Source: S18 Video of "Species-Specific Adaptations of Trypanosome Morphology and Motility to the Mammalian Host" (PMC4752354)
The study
The authors use high-speed microscopy to compare cell shape and movement in several livestock-infective African trypanosomes, in blood, in media of different viscosity and among micropillars. These are single-celled parasites driven by a flagellum attached along the cell body.

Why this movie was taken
It is the example of the short stumpy bloodstream stage of Trypanosoma brucei, from the pleomorphic strain AnTat 1.1, which has both slender and stumpy forms. One cell is filmed in culture medium thickened with 1.1% methylcellulose. Single panel, greyscale transmitted-light image with a relief-like look (contrast method not stated); no fluorescent marker is mentioned. Scale bar 10 µm. No clock is printed; the paper's motility videos were generally recorded at 500 frames per second, but the frame interval and playback speed of this file are not stated. The small dark round spot at upper right is not identified.

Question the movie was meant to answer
How does a stumpy cell move in a medium of raised viscosity, and does its position, orientation or shape change over time?

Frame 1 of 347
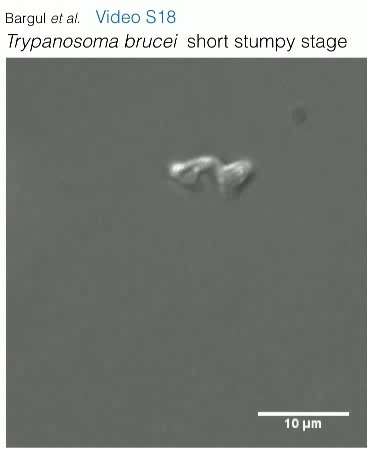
A stumpy *T. brucei* cell is a single elongated parasite whose microtubule corset gives an elastic body, with a flagellum attached along its surface. From other work, the flagellum emerges near the posterior end and runs to the anterior; dynein-driven bending of its axoneme, coupled to the paraflagellar rod, deforms the whole body. Waves travelling from tip to base pull the cell forward, flagellum first, while reversed beats tend to reorient it. Stumpy cells are cell-cycle-arrested and preadapted to the tsetse fly, and are broader and shorter than slender cells, so the same motor must bend a stouter body.

At this scale viscosity dominates and the cell cannot coast: only a non-reciprocal sequence of shapes gives net travel. Methylcellulose raises drag and gives the beat more to push against, so the test is whether beating becomes progress, turning or mere wriggling.

Here the cell is strongly bent, with two broad portions joined by a narrow, arched stretch, spanning about 9 µm end to end, less than its contour length. That is probably a flagellar bend and twist imposed on the body, though a twisted flat region seen edge-on could look similar. One frame cannot show active beating, and neither end is yet securely anterior.

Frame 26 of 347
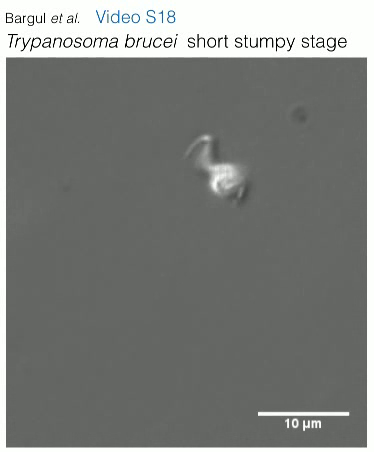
The flagellum is beating and bending this cell out of shape, with little net travel so far. The end away from the broader body mass narrows to a bright bead, unfolds into a thin whip, then hooks and swings across the cell's original long axis. The bead was probably the same filament seen end-on, and its thinness and sweep make it very probably the free anterior flagellum, which settles the polarity left open earlier. What looked like a second broad portion was therefore probably anterior body and flagellum, twisted or partly out of focus.

The arch that first lies against the body becomes the hook of the whip. Its crest moves away from the body, and its distance from the flagellar tip falls from about 5 to 3.5 µm while the whip stays in focus. That suggests a reversed, base-to-tip bend, although some tilt could shorten the whip too. In other work such beats turn the cell across its long axis (PMC3499580).

The attached part of the flagellum passes the force to the microtubule corset, so the body gathers into a compact, rounded profile, perhaps by rolling or tilting toward the viewer rather than truly shortening. The main body shifts by only about 1 µm while the anterior swings round, which suggests reorientation.

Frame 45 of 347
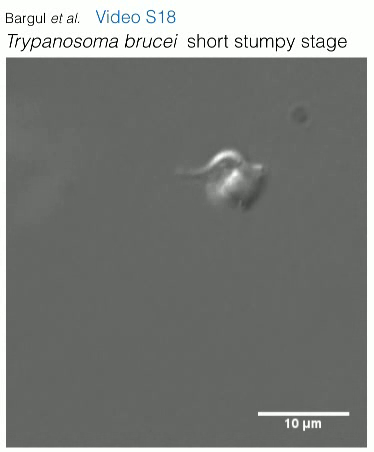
The flagellum keeps beating, but this stumpy cell is turning and deforming in place. The hook straightens, and the flagellum's free part then tips over and dims, probably swinging out of the focal plane, before reappearing roughly a quarter turn from where it pointed upright. A bend first seen near the body seems to shift toward the tip, and an arch then builds over the body behind it. This hints at a base-to-tip, reversed beat, which in other work reorients trypanosomes, although rotation out of plane could give the same projection.

After a slower stretch in which the body stays rounded, the cell opens quickly. The arch lifts clear, the flagellum extends about 4 µm, and the body broadens with a pointed corner opposite. The corset is probably unbending as the cell rolls; whether that corner is the posterior tip or a fold is unclear. The body has moved only about 1 µm, so the beat has still brought almost no progress.

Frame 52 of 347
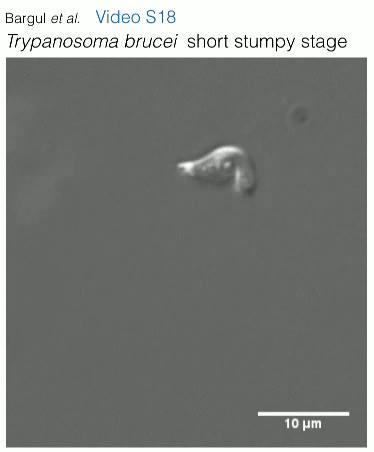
The cell unrolls from its compact posture into a broadside, sharply folded one, without going anywhere. Most of the change is quick and comes midway: the blurred mass beneath the arch thins out as a granular, tapering body appears in focus between the arch and the outstretched tip. The cell body is probably rolling about its long axis into the focal plane, turned by the flagellum that winds around it, since real swelling would not be this fast. The arch, probably the attached flagellum and the body edge it bends, holds its curve almost unchanged, while the remaining mass tightens into a short limb folded back beneath it.

The thin whip draws in to a bright, refractile bead at the same moment, the reverse of how it first unfolded, so the free flagellum is probably tilting until it points along the viewing direction. The broad body now fills part of the stretch where the whip lay, so the base of that whip was probably flattened body seen edge-on. The bright end is therefore still best read as the anterior. The round granule inside could be a vacuole or another organelle. The arch's crest has barely moved, so there is still shape change without progress.

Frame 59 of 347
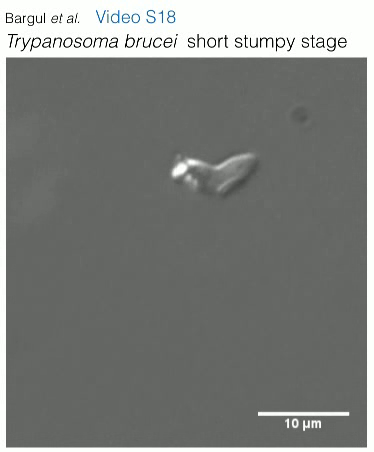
The cell's bend is now moving along its body and opening the fold, still with almost no travel. The arch flattens and its crest moves about 2.5 µm away from the bright tip, while a dip of opposite curvature forms behind it and deepens into a shallow V. The limb folded underneath foreshortens, dims, then swings outward to point obliquely up. This succession looks like a flagellar wave running along the attached flagellum and carrying the elastic corset with it. If the bright tip is anterior, the wave runs tip-to-base, the propulsive direction, unlike the reversed beat suspected earlier; that polarity remains uncertain.

The body is probably rolling too, because the round granule fades and a second ridge appears along the opposite edge. The bright end becomes blunt and intensely refractile, with a small projection beside it, so it is probably curling or tilting out of plane. That end advances by under 1 µm, so a single wave, if this is one, gives little progress.

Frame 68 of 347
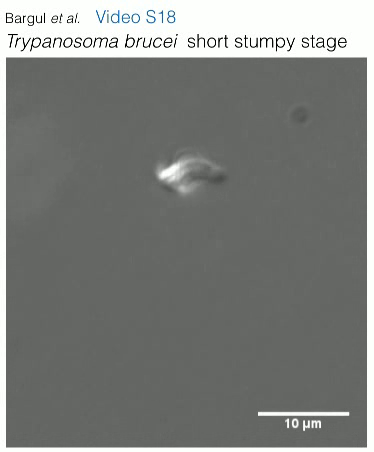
The cell now makes its first clear step toward its bright end, as a new bend forms near that end and passes back along the body. The earlier V opens until the body edge is almost straight, with a sharp kink behind the bright end. The kink then grows into a broad arch and shifts rearward relative to the cell, replacing the shallow dip behind it.

The leading end gains about 1.7 µm while the arch crest stays nearly fixed in the medium, as if the cell slides forward through its own bend. That fits a tip-to-base flagellar wave pushing against the viscous medium, and strengthens the reading of the bright end as anterior. The trailing end closes up by about 3.5 µm, but part of this is probably bending and tilting, since the cell also looks shorter and blurrier. The faint striped fan above the bend is probably out-of-focus or fast-moving flagellum. Whether this step persists or a return stroke cancels it is still open.

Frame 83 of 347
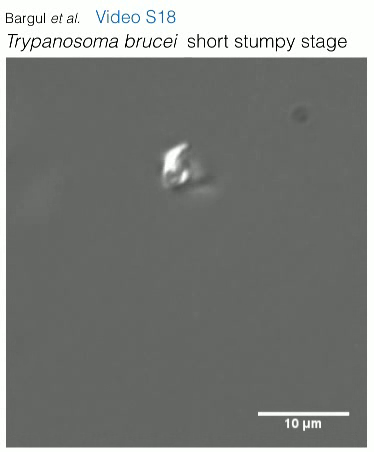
The step forward has stalled, and the flagellum is now folding and turning the cell instead of carrying it on. The arch first collapses quickly into a compact half-moon, about 4.5-5 µm long in focus, while the rest of the body blurs. The stiff corset is unlikely to shorten that much, so the cell has probably tilted and folded out of the focal plane.

After a slower stretch, a narrow projection rises from the upper edge and lengthens into an upright, slightly hooked blade, leaving the in-focus part nearly a quarter turn from its former axis. Meanwhile a blurred streak beneath the body moves away from the old leading end and draws out to about 4 µm, thin and tapering. It is possibly the flagellum, folded back under the cell and sweeping round as it bends and rolls the body.

The projection first appears while the old leading point is still visible, so it is not simply that point swinging round. If the streak is the flagellum, the old leading point was the fold at the cell's front and can still be anterior; this cannot be settled here. The leading edge gains little more than 0.5 µm, then retreats by about 1 µm, giving reorientation without further progress.

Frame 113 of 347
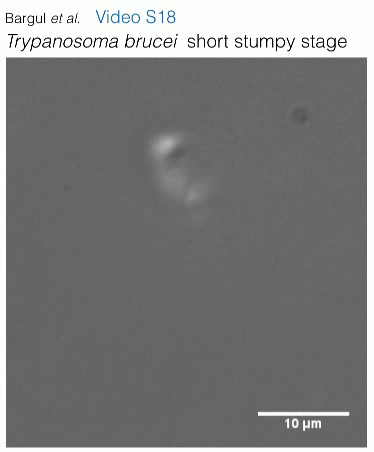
The cell is still folding and turning, but it now carries its whole body out of the focal plane. At first the upright blade leans over into a C-shaped hook, which holds almost still, so the bend briefly stalls. The thin, tapering process beneath, possibly the flagellum, stays extended through this stall, then shortens and is lost from focus. Next the cell opens abruptly: the bright part swings outward by about 1 µm, joined by a narrow neck to a small rounded lobe. The flagellum is probably unbending and rolling the body, with the neck either a flattened region seen edge-on or a tight fold.

Both parts then blur. The bright part keeps its place, while the lobe stretches away from it, and the cell ends as a faint, curved profile about 8–9 µm long. A simple tilt should leave some part in focus, so the cell has probably also shifted along the viewing axis; refocusing or sinking cannot be excluded. My earlier counts of "no progress" therefore cover only travel within the plane. Polarity and wave direction cannot be read here.

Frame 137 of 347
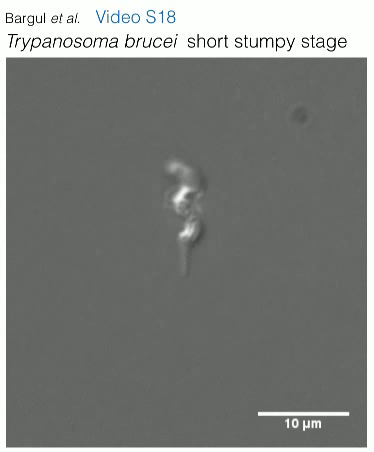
The cell swims back into focus and makes its clearest flagellum-first progress so far, about 2.5–3 µm in the plane. A thin whip, almost certainly the flagellum and perhaps some narrow anterior body, leads from one end. It first trails sideways, then curls into a nearly closed loop, and quickly flicks open to point straight ahead, about 5 µm long, before a fresh bend thickens at its base.

Meanwhile the bright bend behind the whip stays nearly fixed in the medium, and a knob further back shifts rearward before it is lost. The blunt trailing end, still at first, is then drawn forward. Bends that hold or slip backward while the cell advances fit tip-to-base waves pushing against the viscous medium. The coiled outline at the end probably reflects body twist along the attached flagellum.

This secures the anterior here. The bright part that kept its place through the blur sharpens into the trailing end, so it was probably the posterior; the ends named before that folding still cannot be matched with confidence. The unidentified spot never changed focus, which, if it lies in the sample, favours cell movement over refocusing.

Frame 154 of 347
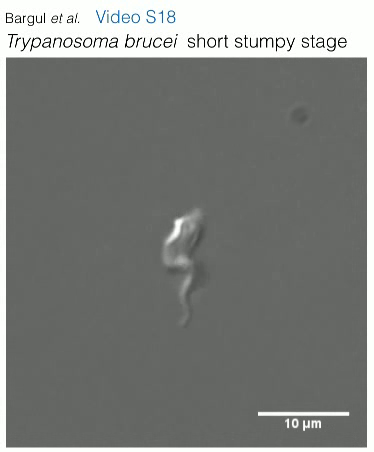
The stumpy cell has settled into its first sustained flagellum-first swim. The flagellar tip and the trailing end both advance a little over 5 µm along a nearly straight path, so the ~13 µm profile is translating, not stretching. Progress is uneven, with two quick surges around a slower stretch, but no return stroke cancels it.

The free flagellum, straight at first, develops a bend near its tip that falls progressively further behind the tip as a new curve forms ahead. A bright bend on the body likewise stays almost fixed in the medium, or slips back by about 1 µm, while the cell passes through it. This strongly supports tip-to-base waves: the bends push rearward against the viscous medium, and drag from the methylcellulose probably limits their slip.

The coiled body opens into a broad profile, then thickens on one side as bright edges swap position. The attached flagellum is probably rolling and twisting the corset as it advances, though the direction of rotation cannot be read from one view.

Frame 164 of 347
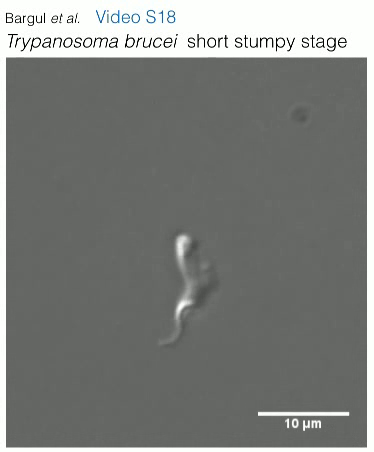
The stumpy cell keeps swimming flagellum-first, and the body bend now passes out through its posterior end. The sharp shoulder slips back by about 1–1.5 µm in the medium while the cell threads forward past it. The broad region behind the shoulder therefore shrinks, first to a short hook and finally to a blunt knob, as the narrow, straighter stretch ahead lengthens. This fits a tip-to-base wave reaching the cell's rear, with the microtubule corset straightening behind it.

The trailing end gains nearly 3 µm along the path, much of it in a quick pull midway as the posterior swings in. The flagellar tip gains about 2 µm and then hooks sideways, while a bright arch sharpens at the whip's base; these are probably the next bends, so beating continues without a visible reversal.

A blurred bulge with a small granule emerges along one flank, so the narrow profile is probably a body rolled partly out of focus, not a thinner cell. Whether the hooked tip steers the cell is unclear.

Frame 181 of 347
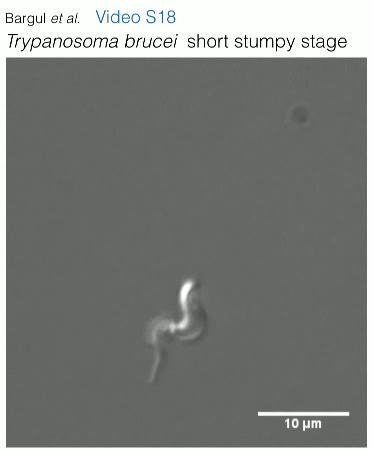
The stumpy cell keeps swimming flagellum-first, covering another 4–5 µm without a reversal, and the two bends flagged last time prove to be the next waves passing along it. The hook near the flagellar tip slips back in the medium by only 1–1.5 µm while the tip straightens out ahead of it; the bend it leaves at the base of the whip now sits about 6 µm behind the tip. The hook was therefore a wave starting. It also goes with a gentle turn: the course veers by roughly 15–20° toward the side the hook pointed.

The bright arch behind it also slips back by only 1–1.5 µm, and the posterior is drawn forward until it nearly reaches that arch, in two pulls separated by a brief pause. The flagellar tip advances more evenly, so the pauses are probably the elastic body being bent and straightened as each wave passes.

The granular flank bulge disappears and a rounded outline emerges between the two bends, giving the body an S-shape. The corset is probably rolling as it is pulled through, though the sense of rotation is still unreadable.

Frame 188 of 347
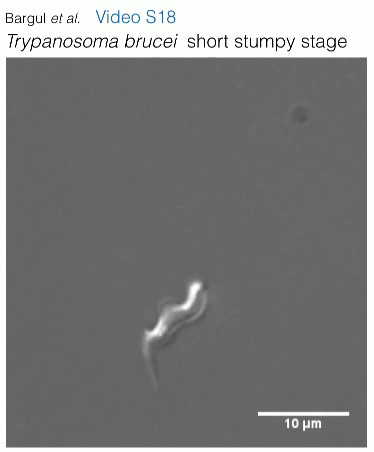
The stumpy cell is now spending its beat mainly on unfolding and rolling, with less forward travel. The flagellar tip gains only about 1 µm, while the posterior stays nearly in place and shifts sideways by a similar amount. The tight S opens, mostly in one quick step midway. The body bend shifts rearward in the medium by about 2 µm, more than the waves before it, consistent with a tip-to-base wave slipping rather than pulling the cell through, although rolling could also move the bright edge.

As the S opens, a broader granular body comes into focus between an undulating bright edge and a thin line along the opposite flank. The corset is probably turning broadside; either edge could carry the attached flagellum. A small, sharp kink replaces the rounded bend at the whip's base, and the whip swings across the body's axis. Its tip briefly draws back and brightens, probably tilting out of plane, then extends again. The interval is too short to tell a turn from one weak stroke.

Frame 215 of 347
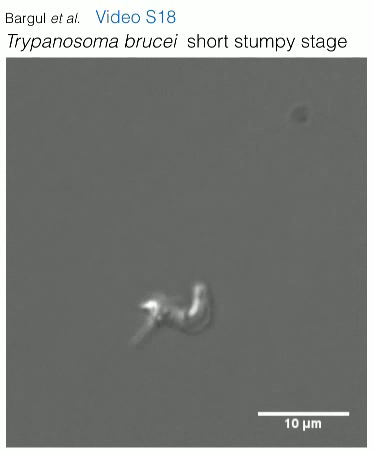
The stumpy cell's flagellum-first swim has stopped, and the beat is now folding and swinging its front end around a nearly anchored rear. This answers the last note's question: the weak stroke began a longer stall. The posterior wavers by about 1 µm and ends within 0.5 µm of where it was, while the flagellar tip ends over 5 µm from its former position, largely drawn back. The whip first shortens and crumples, then briefly springs open again, nearly straight, before tipping over and fading beneath an arch that holds its place. It finally reopens at roughly 50–60° to its direction at the start, with a sharp kink at its base. The beat therefore went through more than one stroke without progress.

As the whip beyond the arch shortens, the bend appears to lie closer to the tip. That would fit a reversed, base-to-tip beat, which in other work reorients trypanosomes (PMC3499580), but the fading means tilting out of plane could explain it equally well.

The mid-body bend also deepens into a U, and the posterior briefly opens into a broad, two-edged profile before narrowing again. The corset is probably rolling and twisting under the attached flagellum, not widening. Whether the whole cell takes up the whip's new direction is still open.

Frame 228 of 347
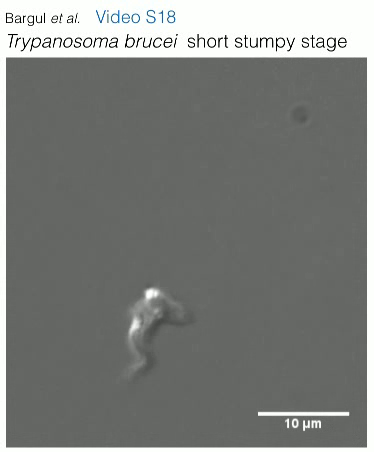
The stumpy cell is swimming flagellum-first again, so the stall was an interruption, not an end to progress. The whip swings back by about 20–25° as it lengthens, so the flagellar tip advances close to its earlier course; most of the whip's large swing during the stall was not kept as a new heading. The tip gains about 4 µm, fastest early on, while the sharp bend behind the whip stays nearly in place, slipping back only about 1 µm. The stretch ahead of that bend roughly doubles in length, and by the end it includes broad, granular cell body. The cell is therefore threading around its own bend, as expected of a tip-to-base wave pushing on the viscous medium.

The posterior, first folded upright in the U, swings out to straighten, then is drawn in by about 2 µm. The corset is probably springing open as its bend passes out through the rear, while the fading bright edge suggests simultaneous rolling.

A new bend forms near the flagellar tip and sharpens almost fixed in the medium, probably the next propulsive wave. Any reversed beat during the stall, still unproven, is not evident now.

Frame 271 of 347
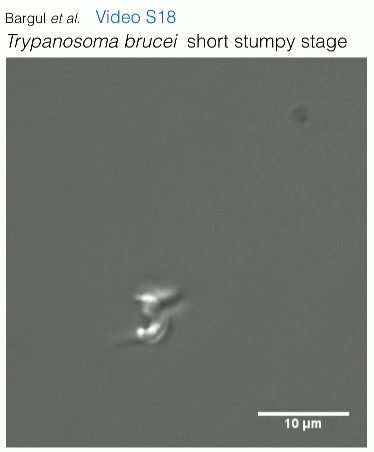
The stumpy cell's resumed swim was short-lived: the beat is again twisting and turning the cell almost in place. First the posterior swings into line and the body rolls broadside, showing a broad, granular, blunt-ended profile about 7–8 µm long, while the flagellum curls beneath it into an S. The cell's long axis now lies only some 15–20° from where it lay before the previous stall. The flagellar tip briefly reaches out and draws back, so this bend brings little lasting advance.

The whip then blurs away, probably tilting out of plane, and tight, bright folds appear at the body's front, which draws back by about 2 µm. The smooth body soon breaks up into a blurred rear cap, a narrow neck and a bright fold. The attached flagellum is probably twisting the corset so that the flattened neck is seen edge-on, rather than constricting it.

Late in this stretch the flagellum emerges from the front fold again, first ending in a bright bead, as if nearly end-on, then as a thin whip. It points roughly 45° from its former direction, with its tip about 4 µm from where it was, displaced mostly backward. A reversed beat could cause this swing, but with the whip lost midway, wave direction cannot be read.

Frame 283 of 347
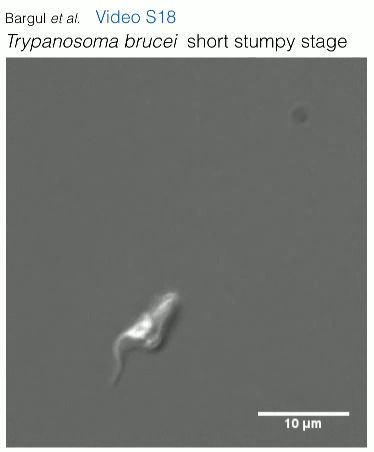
The stumpy cell unwinds its twisted body and throws the flagellum out ahead of it again, preparing for a swim rather than yet making one. The neck between rear cap and front fold gradually fills in to a continuous, broad body, then the rounded rear opens abruptly into a tapering posterior. This supports the earlier reading of a twisted corset seen edge-on, not a constriction; its elastic recoil probably adds to the flagellar drive.

Meanwhile the whip's tip hooks one way, then quickly flicks over to bend the other way, a swing of roughly 70–80°. That brings the whip back close to the direction in which the cell last swam, and the extended cell lies on nearly the same axis as before it folded. The twisting therefore swung the front out and back, with little net reorientation.

The tip gains 4–5 µm beyond a bend at the whip's base that shifts by less than about 1 µm late on, as expected if a tip-to-base wave is starting, though this is too brief to prove. The fold under the front body hardly moves, so the roughly 12 µm profile reflects unfolding, not translation.

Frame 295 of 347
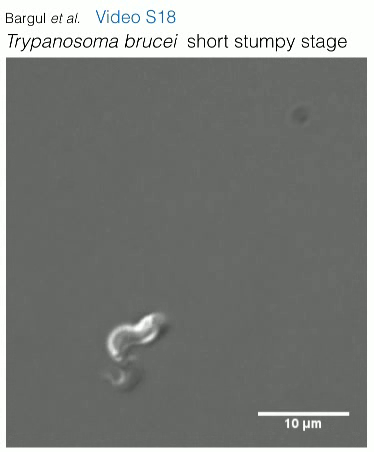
The stumpy cell now turns its unfolding into real flagellum-first travel, about 2–2.5 µm along the regained heading, which supports the tip-to-base wave suspected last time. The bend at the whip's base stays within about 1 µm while broad cell body enters and fills it, and small granular points, probably organelles, appear to move round the curve with it. The posterior is drawn in by about 2.5 µm, though it blurs partway, so some of that may be tilt. The cell is again threading through a bend that grips the viscous medium.

The crumpled fold at mid-body smooths into a continuous, gently waisted profile, probably as the corset untwists and rolls.

The flagellar tip first gains about 1.5 µm, then swings sideways and curls back as a second, opposite bend deepens almost in place behind it. The link to the body also dims, probably leaving focus. This could be the next propulsive wave or the start of another stall; earlier hooks led to both.

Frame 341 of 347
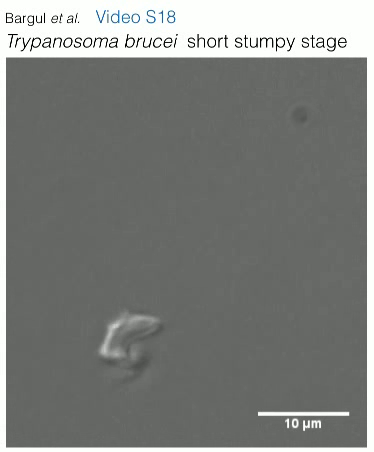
The stumpy cell's latest swim has stalled, so the opposing hook in the flagellum led to another bout of folding and not to lasting propulsion. The whip first reaches down and away, then flicks across to the opposite side, stretching out clearly, before folding back beneath the front body and blurring, probably out of the focal plane. The front of the body pushes out by 1–1.5 µm during this and draws back again. The posterior only sways by 1–2 µm and ends within about 1 µm of where it began, so neither flick carries the cell forward.

The body's edge sharpens into a kink that shifts about 2 µm toward the rear, becomes a notch near mid-body, and finally softens as a broad, tapering rear comes into view behind an angular front. The rearward shift would fit a tip-to-base bend that slips instead of pulling, though a roll of the elastic corset could also move the edge. A reversed beat could contribute, but the whip is lost too often to show it.

This cell therefore moves intermittently: flagellum-first swims, one sustained and others short, separated by folding and deformation in place.

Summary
The flagellum of this stumpy *T. brucei* cell bends an elastic, microtubule-supported body. In a viscous medium, only bends that travel along the cell in a non-reciprocal way can carry it forward. Real time is unknown, so I give frame numbers; the file holds one image at its start (1–7) and end (332–347), so stillness there says nothing about the cell.

Over frames 7–113 the cell mostly folded, rolled and turned in place, with one step of about 2 µm near frame 68, and then left focus. Early on, a bend ran out through the tip of the in-focus flagellum (17–28), probably a reversed, base-to-tip beat. The cell returned and swam flagellum-first over about frames 113–181. Its bends stayed nearly fixed or slipped back 1–2 µm while the cell threaded through them, as expected of tip-to-base waves. Around frames 188–215 the swim stalled and the whip swung by 50–60°, then largely swung back. A short swim followed to about 228, then twisting in place to 271, unfolding by 283, a step of about 2–2.5 µm by 295, and another stall to the end. The cell ended about 20 µm from its start, most of that gained between frames 113 and 228.

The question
The movie answers this clearly for position, orientation and shape in this one cell, and only partly for mechanism. The cell moves intermittently, with flagellum-first swims interrupted by folding in place. Position changes by about 3 µm from frame 1 to 68, about 9 µm from 68 to 154, 8–9 µm from 154 to 228, and about 3 µm to 341. The flagellum points in many directions during stalls, but once polarity is clear the extended cell's axis turns only gradually: about 25° during the sustained swim (137–188), another 15–20° across the first stall, and almost nothing across the second (246–283). Shape varies from a compact fold (30, 75) to an extended profile with a leading whip (154, 283), through bending and rolling rather than growth. Without a clock, speed and beat frequency cannot be given. With no comparison, the effect of viscosity or of being stumpy cannot be judged.

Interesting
First, bend slip alone does not separate swimming from stalling. A body bend slipped back about 1.5 µm while the cell advanced well (154–161), and about 2 µm when it hardly advanced (181–188). Bend shape, rolling or out-of-plane motion probably matters too. I am confident of the distances, less so of the cause. Tracking bends in three dimensions with flow-tracer beads, across several methylcellulose concentrations, would test it.

Second, the stalls (188–215, 246–283) swung the flagellum widely but left only a small net turn. In other work, even a few base-to-tip beats change a trypanosome's swimming direction (PMC3499580). Here the best sign of such a beat comes early (17–28); during the later stalls the whip left focus, so reversal there is a guess. High-speed imaging of a labelled flagellum in three dimensions, with waves scored by direction, would show whether stumpy cells in a thick medium reverse without fully reorienting.

Third, the body repeatedly narrowed to a neck and then reopened broadly (259–283), suggesting that the flagellum twists the corset, which stores elastic energy and recoils. I am moderately sure of the twist and unsure of the recoil, since rolling alone could look similar. Surface-labelled cells in three dimensions, comparing stumpy with slender forms and softened corsets, would test this.

